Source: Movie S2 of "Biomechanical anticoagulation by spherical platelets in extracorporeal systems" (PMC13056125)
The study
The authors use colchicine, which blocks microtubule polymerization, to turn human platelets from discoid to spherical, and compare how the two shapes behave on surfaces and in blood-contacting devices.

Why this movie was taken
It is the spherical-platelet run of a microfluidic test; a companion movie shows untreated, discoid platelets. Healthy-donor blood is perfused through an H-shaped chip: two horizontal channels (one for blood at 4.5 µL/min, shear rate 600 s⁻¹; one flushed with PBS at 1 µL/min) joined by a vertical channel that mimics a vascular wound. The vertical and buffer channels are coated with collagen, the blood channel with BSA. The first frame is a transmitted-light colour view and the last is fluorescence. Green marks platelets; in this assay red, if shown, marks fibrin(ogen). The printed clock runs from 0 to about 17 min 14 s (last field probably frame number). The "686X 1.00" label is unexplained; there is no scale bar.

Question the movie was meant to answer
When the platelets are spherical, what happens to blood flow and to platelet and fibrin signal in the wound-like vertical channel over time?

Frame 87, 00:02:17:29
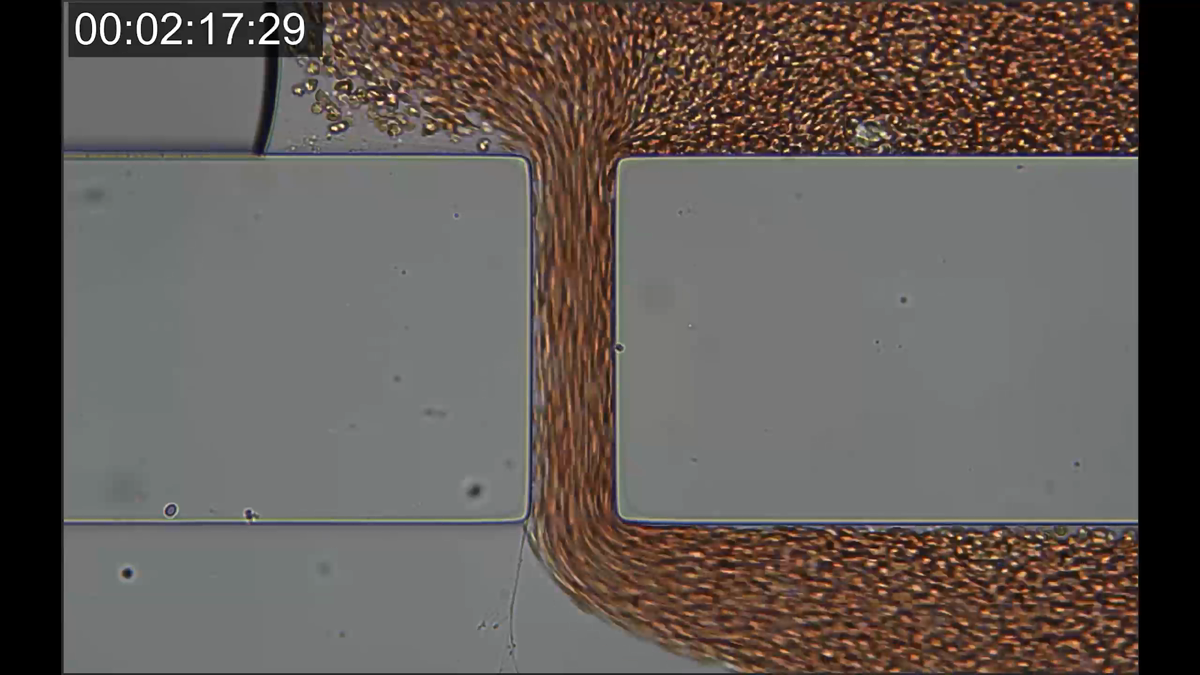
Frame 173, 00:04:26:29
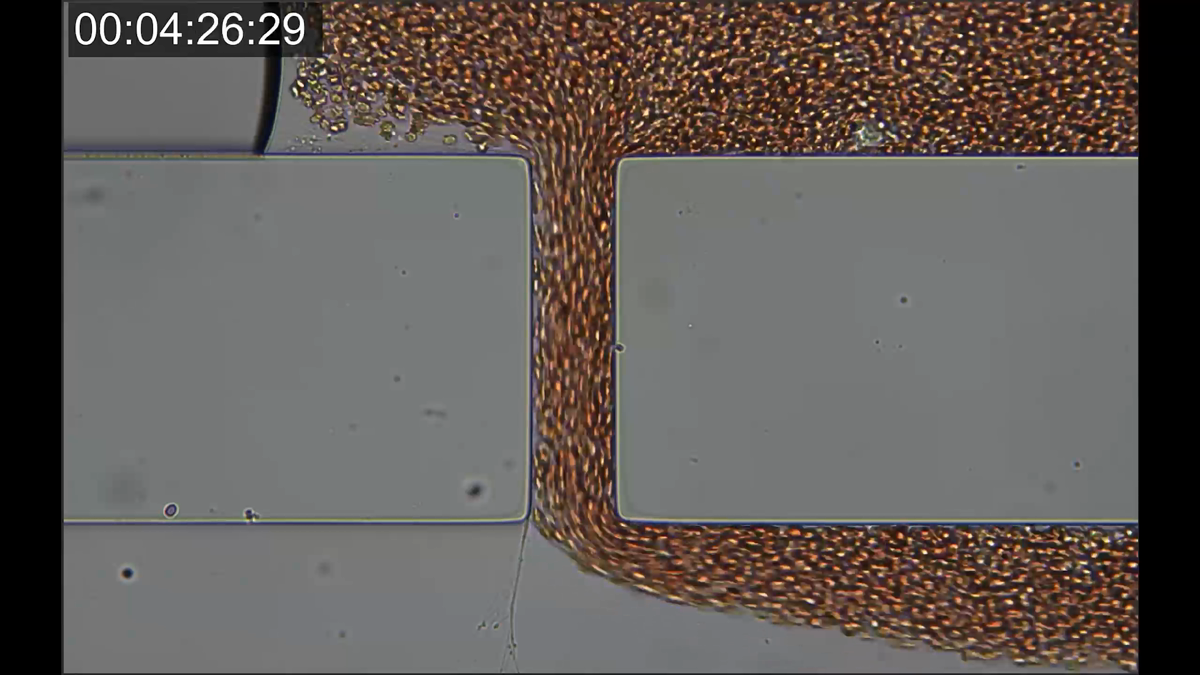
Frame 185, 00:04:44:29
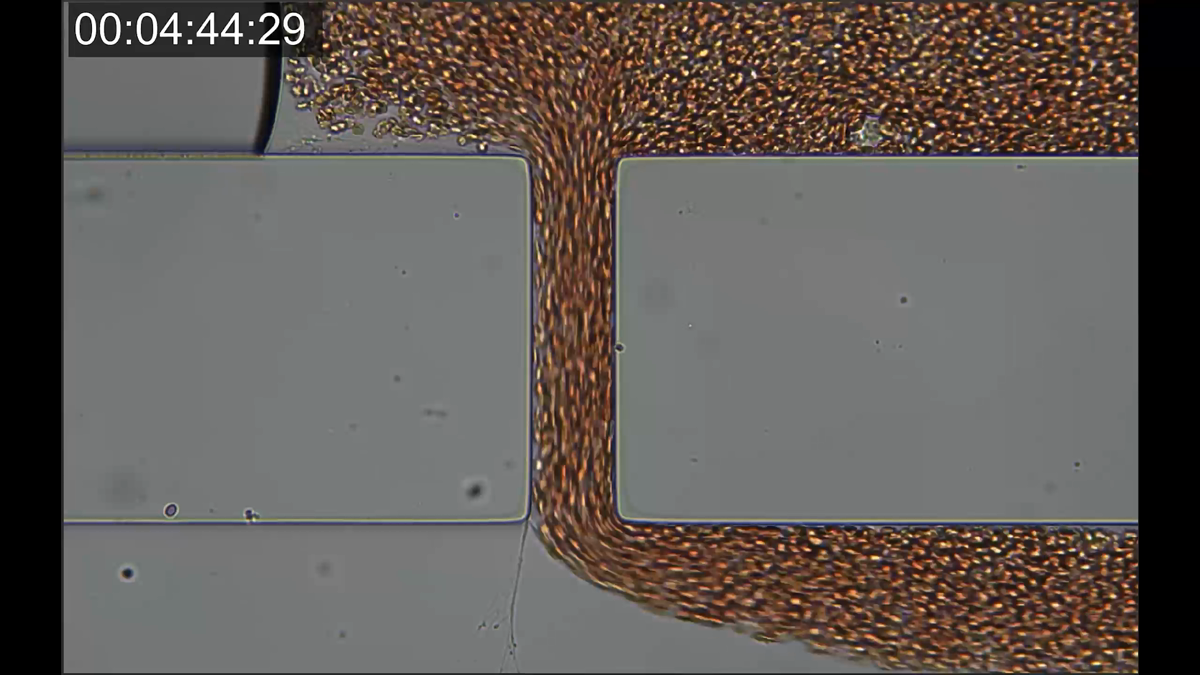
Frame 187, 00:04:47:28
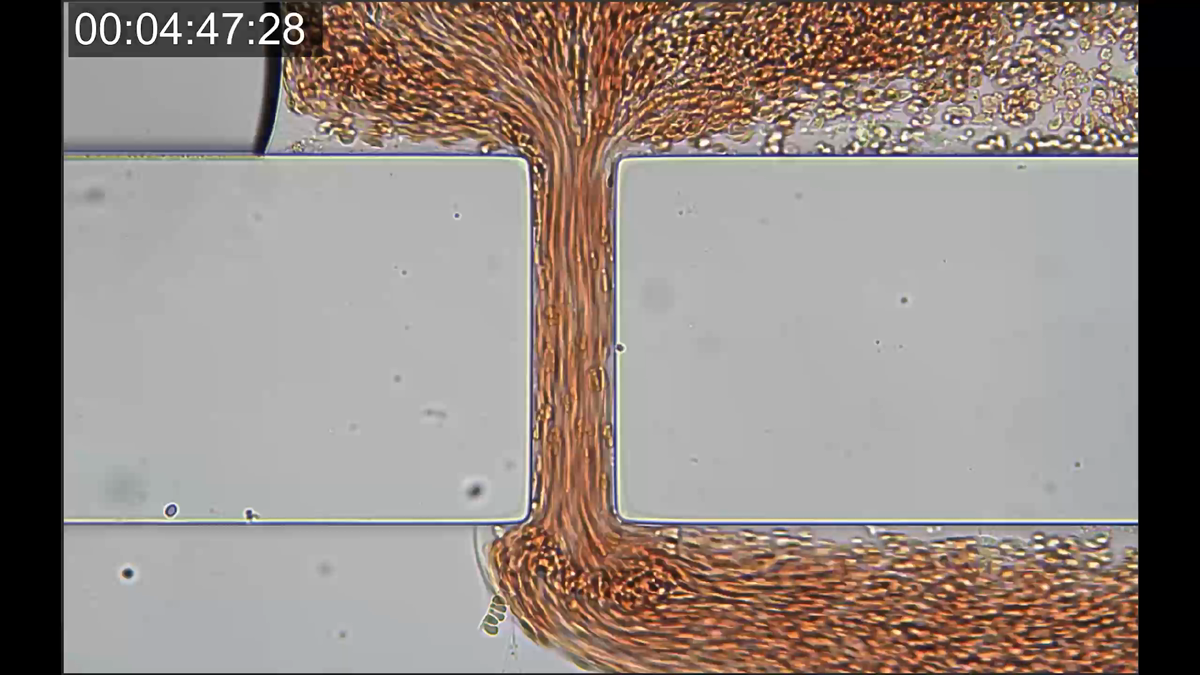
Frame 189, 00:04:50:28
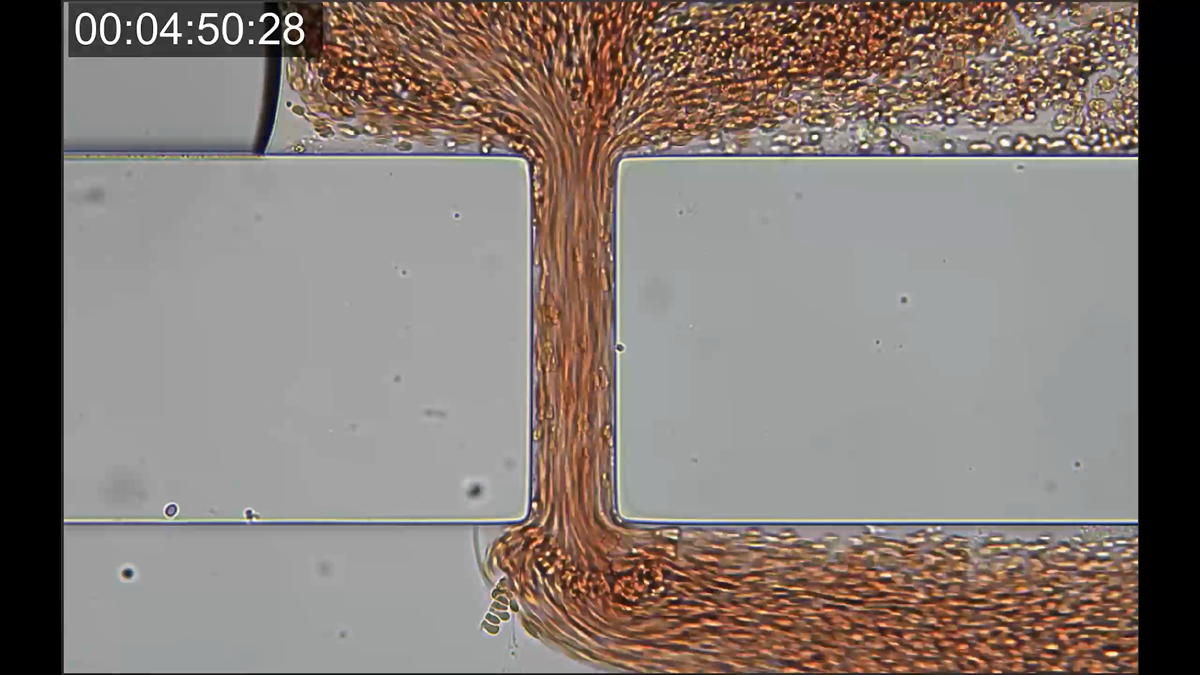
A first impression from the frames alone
Platelet aggregates sit mainly on the passivated channel, and the brightest dates from the first half minute. Seen: final fluorescence puts the large aggregates in the slow arm and only specks in the collagen passage. The brightest one coincides with a pale clump noted from about 0:20, which shows no obvious growth. Inference: early capture or arrival of preformed clumps, followed by arrest of growth, fits better than steady recruitment. Low shear, imperfect BSA blocking or adsorbed fibrinogen could explain the location. If spherical platelets arrived already clumped, fewer free platelets would be available for the wound, which is an alternative to a shape effect on collagen capture.

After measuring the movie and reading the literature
Largest platelet clumps settled early, beside mock wound
In one run with ball-shaped platelets, the six largest of eight measured clumps in the slow arm beside the mock wound were already there when that arm first came into focus, and the paper's own pictures include early clumps outside the wound in untreated and half-treated blood too.

What cannot be tested comes first: nobody counted clumps before perfusion, fluorescence was not continuous, and shear was not matched. Cause is therefore inferred. Everything measured comes from one movie and one fluorescence snapshot.

Blood carrying colchicine-rounded platelets runs past a narrow collagen-lined passage. The first reader saw that the final green clumps lie beside it, in the slow arm of the BSA-coated channel, and that the brightest was visible very early. Both hold. Green above background is 7.7 units per pixel in the slow arm and 0.025 in the passage, and the brightest object coincides with a pale clump seen from clock 0:20.

Arrival was not witnessed: the clump appears at a refocus between frames 7 and 9. Nor is it alone. Six of eight slow-arm clumps, the six largest, are paler than every clump-free position in frames 9-39; five stay so through frame 185. The two smallest fail, and only one of three buffer-channel clumps passes. Later the measure itself fails, with one of eight top-ranked, probably because lighting and haematocrit changed; unbroken persistence is thus not measured. Growth was followed in the bright clump only, with no trend until frame 191.

Coating does not explain the pattern. The fast arm, with the same BSA, is as clean as the passage, while the collagen buffer channel has clumps. Slow or disturbed flow fits better, but a bubble blocked the left arm for seven minutes, making this run unusual.

The source figures supply partial controls. One discoid field at 2 min has a large green deposit on the blood-channel wall beside a nearly empty passage (Fig. 2A3), and one 50% spherical field has clumps outside an empty passage (Fig. S1G2). Movies of those conditions seal. This weakens the idea that clumping starved the wound, without excluding it. The match is imperfect: in Movie S1 the early clump is in the other arm, the passage wall is already coated at 0:17, and right-arm clumps grow. Clumps preformed in the tube and early local deposition remain indistinguishable; pump-made aggregates entering an H-shaped chip are known (PMC4846989).

The paper prints the distribution in Figs 2B3, 2B4 and S1G2 and scores platelets only in the passage; I found no discussion of the rest in the passages read. What remains is a caution about the assay: early clumps lie outside the scored region. That rounded platelets start clumps but fail to extend them is possible, untested, and unlikely to be settled without matched counts.

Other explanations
1. Clumps preformed in tube or tubing, then caught: about 40%, overlapping the above. For: large at first sight, the measured one does not grow. Against: arrival never seen; perfusion may have run about a minute before frame 9.
2. Treated blood arrived clumped, leaving fewer free platelets for the wound (first reader's alternative): about 12%. Against: early clumps outside the passage in one discoid and one 50% field, and passages seal in S1 and S7. Whether those stills come from the same chips as the sealing movies is not known. Not excluded without counts.
3. Imperfect BSA coverage alone: about 15%. Against: clean fast BSA arm. Collagen spill at the corner is possible, since the solution front is held at the passage mouth.
4. Bubble-disturbed flow specific to this run: about 25% as a main contributor. For: a check. Against: right-arm clumps also in Figs 2B3 and S1G2, where no bubble is seen.
5. Display artefact: under 5% for the six large objects; not excluded for the small ones.
6. Leukocytes in the clumps: about 20% as a contributor. DiOC6 is the green dye named in the SI, not for the chip specifically, and is not platelet-specific (established knowledge).

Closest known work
Nearest: PMC13056125 (source, opened). Figs 2A3, 2B3, 2B4 and S1G2 print the distribution. Left as new: only the measurement that 6 of 8 slow-arm clumps were in place by the first focused frames, and that clumps lie outside the scored region.
PMC4846989 (opened by passages): H-shaped chip in which aggregates made by a peristaltic pump adhere or occlude the bridge. Same: preformed aggregates in an H-shaped chip. Differs: rat blood, pump, bridge blocked.
PMC3806794 (opened by passages): aggregates form downstream of a micro-contraction in the deceleration zone. Same: local flow sets position. Differs: stenosis geometry.
PMC8184800 (opened by passages): 20 nM colchicine lowers collagen-induced aggregation in whole blood; a chemical rival to the shape effect, not about clump location.
PMC3552855, PMC7037340: abstracts only.

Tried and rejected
Temporal-variance maps and connected pale area as a growth curve: confounded by lighting jumps at frame 187 and near 540 and by haematocrit. Pale index in Movie S1: the clump and right-wall boxes fell on PDMS and are not used; the passage box shows the index can detect growth (pale fraction 0 to 79%), and the far right arm also became paler (-45.9 to -31.7). "Nearly all clumps are early" was narrowed to 6 of 8 after the per-object test; "buffer clumps also early" narrowed to 1 of 3. Flow direction from tethered red cells: not conclusive; decoded frames about 3 s apart, too sparse for velocity. No scale bar in this movie, so no shear estimate.

